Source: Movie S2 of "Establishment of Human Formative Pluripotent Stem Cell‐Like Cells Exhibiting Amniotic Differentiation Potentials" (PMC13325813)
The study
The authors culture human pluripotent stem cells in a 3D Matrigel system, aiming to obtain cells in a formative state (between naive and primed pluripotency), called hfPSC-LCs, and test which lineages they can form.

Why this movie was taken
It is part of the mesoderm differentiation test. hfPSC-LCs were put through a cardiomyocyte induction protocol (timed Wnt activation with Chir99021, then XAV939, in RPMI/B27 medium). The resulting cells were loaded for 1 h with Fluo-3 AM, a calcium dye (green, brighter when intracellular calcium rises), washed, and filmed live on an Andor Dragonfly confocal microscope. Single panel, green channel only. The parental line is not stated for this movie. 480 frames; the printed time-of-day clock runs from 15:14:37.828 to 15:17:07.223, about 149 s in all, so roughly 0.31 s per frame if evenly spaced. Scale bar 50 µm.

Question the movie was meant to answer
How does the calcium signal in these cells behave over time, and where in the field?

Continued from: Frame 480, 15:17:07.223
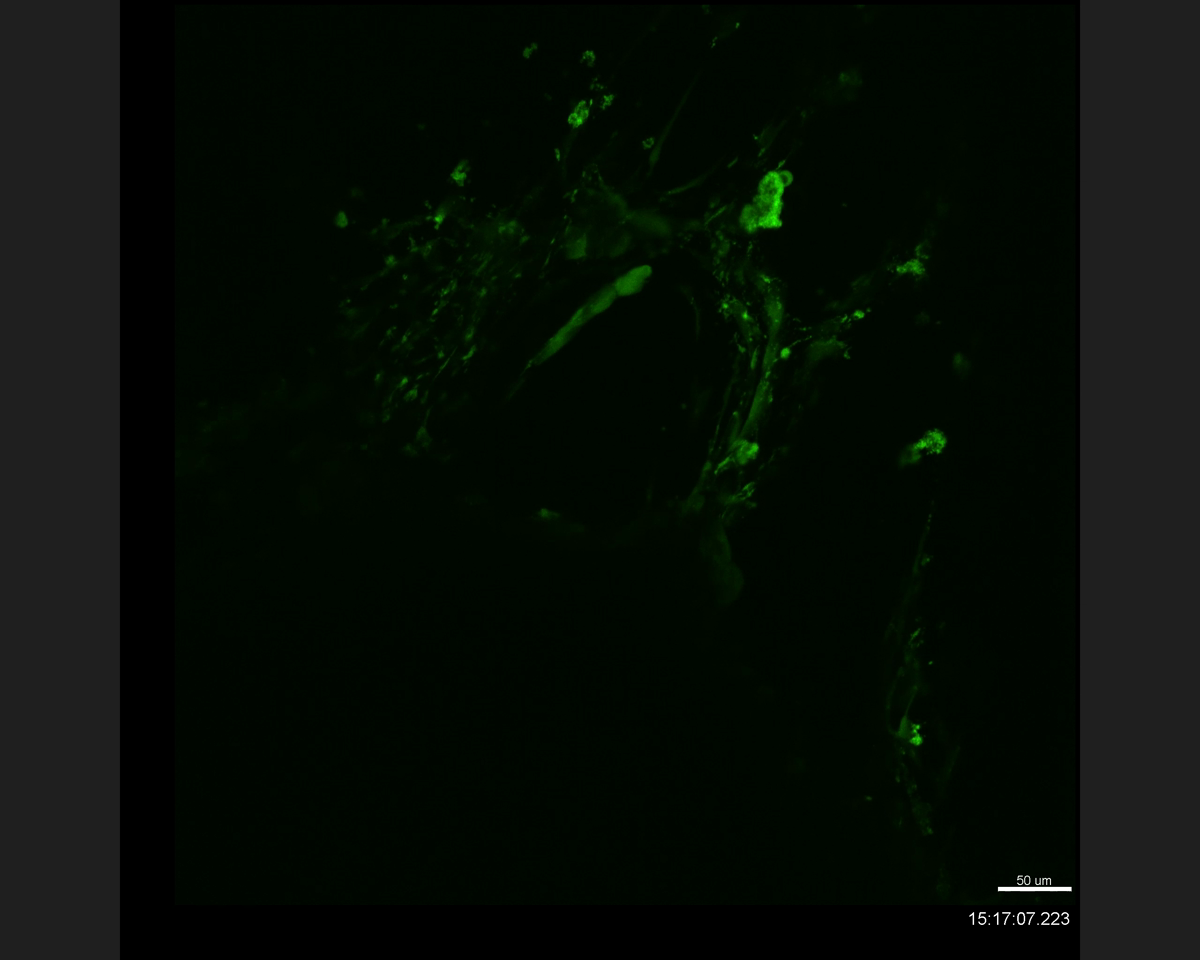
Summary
Several small groups of cells repeatedly raise and clear cytosolic calcium, each at its own pace, and contraction follows calcium in one region. In stem-cell-derived cardiomyocytes, L-type entry and ryanodine-receptor release drive such transients and SERCA refills the store [PMC3069979]; this movie shows only the resulting calcium signal.

The arc, the foot and two rounded cells toward the left margin fire together on all 58 beats, filling within about 0.3–0.6 s and largely emptying in under a second. Their intervals average 2.4 s in the first 53 s, then become longer and irregular (1.6–3.7 s), with some weak beats, but they beat to the end. Tissue there moves up to about 8 µm and the far strand about 1 µm or less. When a beat is caught mid-rise, calcium is ahead of movement.

The slender structure fires about 107 times, roughly every 1.35 s and less evenly late on. The left-margin cells beat every 1.5–1.7 s, and faint cells at the end of the separate strand about every 2 s while their signal is clear. The rounded pair fires nine times, last at about 15:15:52.7.

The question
Largely answered. Calcium rises and falls repeatedly in a minority of cells, in local groups without a field-wide rhythm. The arc, foot and left rounded cells share every beat, whereas the slender structure and left-margin cells show no fixed phase with them or with each other. The rounded pair is occasional and slow. Strand grains and bright clumps move but do not flash. Frames 0.31 s apart are enough for rates but not for conduction order or true peak heights, focus changes affect amplitudes, and cardiac identity is not tested here.

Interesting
Neighbouring groups keep separate rhythms for the whole recording. Isolated stem-cell-derived cardiomyocytes beat at varied rates, while confluent layers synchronise [PMC4370601], so gaps in coupling are a likely reason; I am confident of the independence, less so of the cause. Voltage imaging with point pacing, a gap-junction blocker and connexin-43 staining would test it.

The arc and foot become irregular although their strongest contractions do not weaken. Their flashes dim by about a third, as do the grains, which fits bleaching or dye loss rather than failing calcium release. The irregularity could come from an unstable pacemaker, failed conduction, or the effect of light and dye. Filming at lower light with a genetically encoded sensor would help.

The slender structure's low points rise during the movie while its peaks barely change, and the smooth signal in the lower strand and one cell of the pair also climbs, against the fading of the grains. Resting calcium may rise, clearance may slow, or dye may move from organelles to cytosol; my confidence is low. Ratiometric Fura-2, organelle co-staining and SERCA or exchanger inhibition would separate these.

